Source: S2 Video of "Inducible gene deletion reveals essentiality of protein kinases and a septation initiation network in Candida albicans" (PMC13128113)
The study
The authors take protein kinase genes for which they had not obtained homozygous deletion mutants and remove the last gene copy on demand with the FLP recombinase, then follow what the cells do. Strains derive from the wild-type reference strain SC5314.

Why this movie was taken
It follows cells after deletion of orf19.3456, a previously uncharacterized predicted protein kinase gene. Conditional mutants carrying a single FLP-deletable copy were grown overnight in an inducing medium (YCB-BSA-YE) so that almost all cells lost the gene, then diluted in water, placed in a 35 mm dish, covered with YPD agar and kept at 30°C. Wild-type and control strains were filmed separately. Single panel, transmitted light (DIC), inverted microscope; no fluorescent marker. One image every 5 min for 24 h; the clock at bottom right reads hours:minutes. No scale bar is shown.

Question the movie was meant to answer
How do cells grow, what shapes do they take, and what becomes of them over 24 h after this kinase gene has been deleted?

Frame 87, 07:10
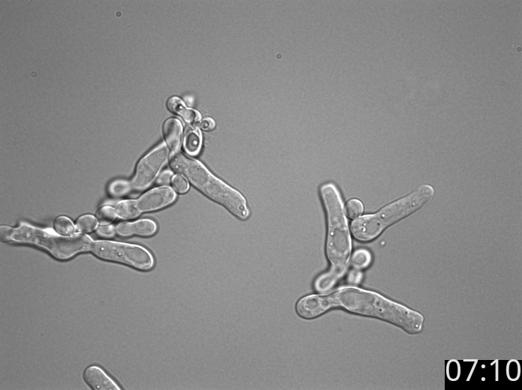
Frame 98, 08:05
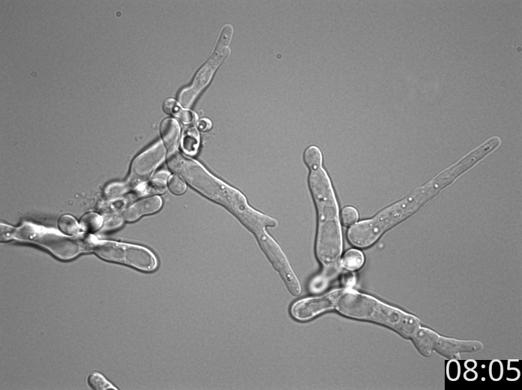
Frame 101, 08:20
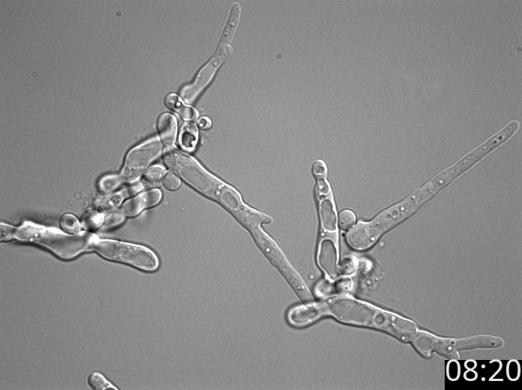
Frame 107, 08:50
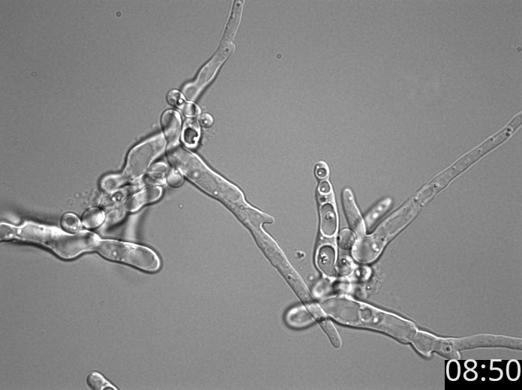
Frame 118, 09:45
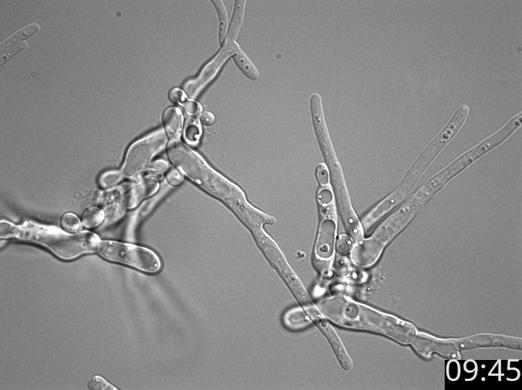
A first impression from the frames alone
Connected lobes lose volume together within one frame interval, apparently over many cell lengths. Seen: separate collapses at 07:05–07:10, 07:20–07:25, 08:10–08:15, 10:00–10:05 and 13:40–13:45, each involving several lobes. At 13:45 the terminal knob and a long tube narrow with the body. Inference: cytoplasm is continuous across necks that should have been sealed. Because debris often lies at crowded bases, old necks may also be the breach sites. This narrows the defect toward septation or mitotic exit but does not prove it.

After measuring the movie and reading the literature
Connected lobes of dying mutant yeast collapse together
In six of six collapses examined in lobed Candida cells lacking the orf19.3456 kinase, several joined parts changed within the same five minutes, as expected if missing cross-walls had left them one compartment, although shared cytoplasm was never tested directly.

No test of shared cytoplasm exists in these movies: there is no fluorescent marker, no septum stain on the filmed cells, and only one frame per five minutes. What follows is a reading of shape.

After loss of the orf19.3456 kinase, Candida cells turn into chains of swollen lobes and then tubes. The first reader saw joined lobes lose volume together. All five stated events are real, and a sixth occurs at 11:35. In six of six, at least two joined parts change in the same interval by eye. Measured narrowing at two or more joined places is weaker, two of five: at 08:15 three levels of one body narrow by 2.7 to 5.0 px, and at 10:05 a body falls from 33.0 to 18.8 px while its tube loses about 1.4 px. Separate neighbours keep their width in events A, B, C and E.

Several results go against the full claim. At 13:45 the body narrows from 33.0 to 21.2 px, but its branches do not narrow and its tube changes focus, so the reported narrowing of the long tube is not confirmed. At 10:05 a second tube of unknown connection empties too. The 08:15 collapse continues for two more frames. At 22:35 two adjacent bodies change together and I cannot tell whether they are joined.

The kinase-dead strain repeats the pattern at four sites, with four others unclear. In one, a lobed cell and the round cell at its base shrink while the next yeast cell in the chain stays full. The orf19.5376 mutant gives one clear case of four and the auxin movie none of four. Control cells show no collapse in ten sampled frames; my automatic score could not test this further.

The best explanation, at about 0.8, is that each lobed cell is one unseptated compartment, so one breach deflates it. That is inferred. Breach at old necks is not supported, since debris lies along the body or at distal points in some events.

The source paper already reports missing septa, multinucleate cells and lysis, and Fig 4 shows this movie. It does not describe joint collapse in the parts I read. Earlier work on chitin synthase mutants used the converse argument: dye in a dead compartment stopped at a sealed septum. What is left as new is a modest live readout of a published defect.

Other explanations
1. Sealed lobes bursting independently or one after another within 5 min, about 0.07: unlikely to recur in 6 of 6 events with spared neighbours; not excluded at this frame rate.
2. One burst damages attached sealed lobes by shock or osmotic change, about 0.05: the spared attached yeast cell in S6 frame 80 speaks against it, one case only.
3. Septa present but porous or failing at lysis, about 0.06: DIC cannot exclude it.
4. Focus or stage artefact, about 0.02 for the whole finding: registration is steady and neighbours unchanged. For the E tube and branches alone, refocusing after the body deflates is a real possibility, since they change contrast without measured narrowing.

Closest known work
PMC13128113 (opened): same movie; already reports lysis and missing septa, which gives the conclusion; does not, in the parts read, describe joined lobes collapsing together.
PMC4557417 (opened), nearest outside paper: in C. albicans chs2 chs8 hyphae, propidium iodide in a dead apical compartment did not extend to its neighbour, taken as a sealed septum. Same logic, opposite outcome.
PMC5995815, C. albicans Cdc15 (abstract opening only) and PMC9105162, SIN-like kinases in Ogataea (abstract opening only; full read refused): related pathways; joint collapse not checked.
Left as new: only the live DIC readout, that joined lobes deflate together in this mutant.

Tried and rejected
Gradient-threshold widths were unstable in overlapping lobes and the script stopped with an error; replaced by kymographs and edge positions. Whole-frame difference misses A and B. The local step score flags A-E but scores crowded control yeast as high, so it was dropped as an absence test. Frames 149 and 164 were viewed as further events and rejected: contents rearrange in an already collapsed cell. Breach at old necks was checked against debris and not upheld.

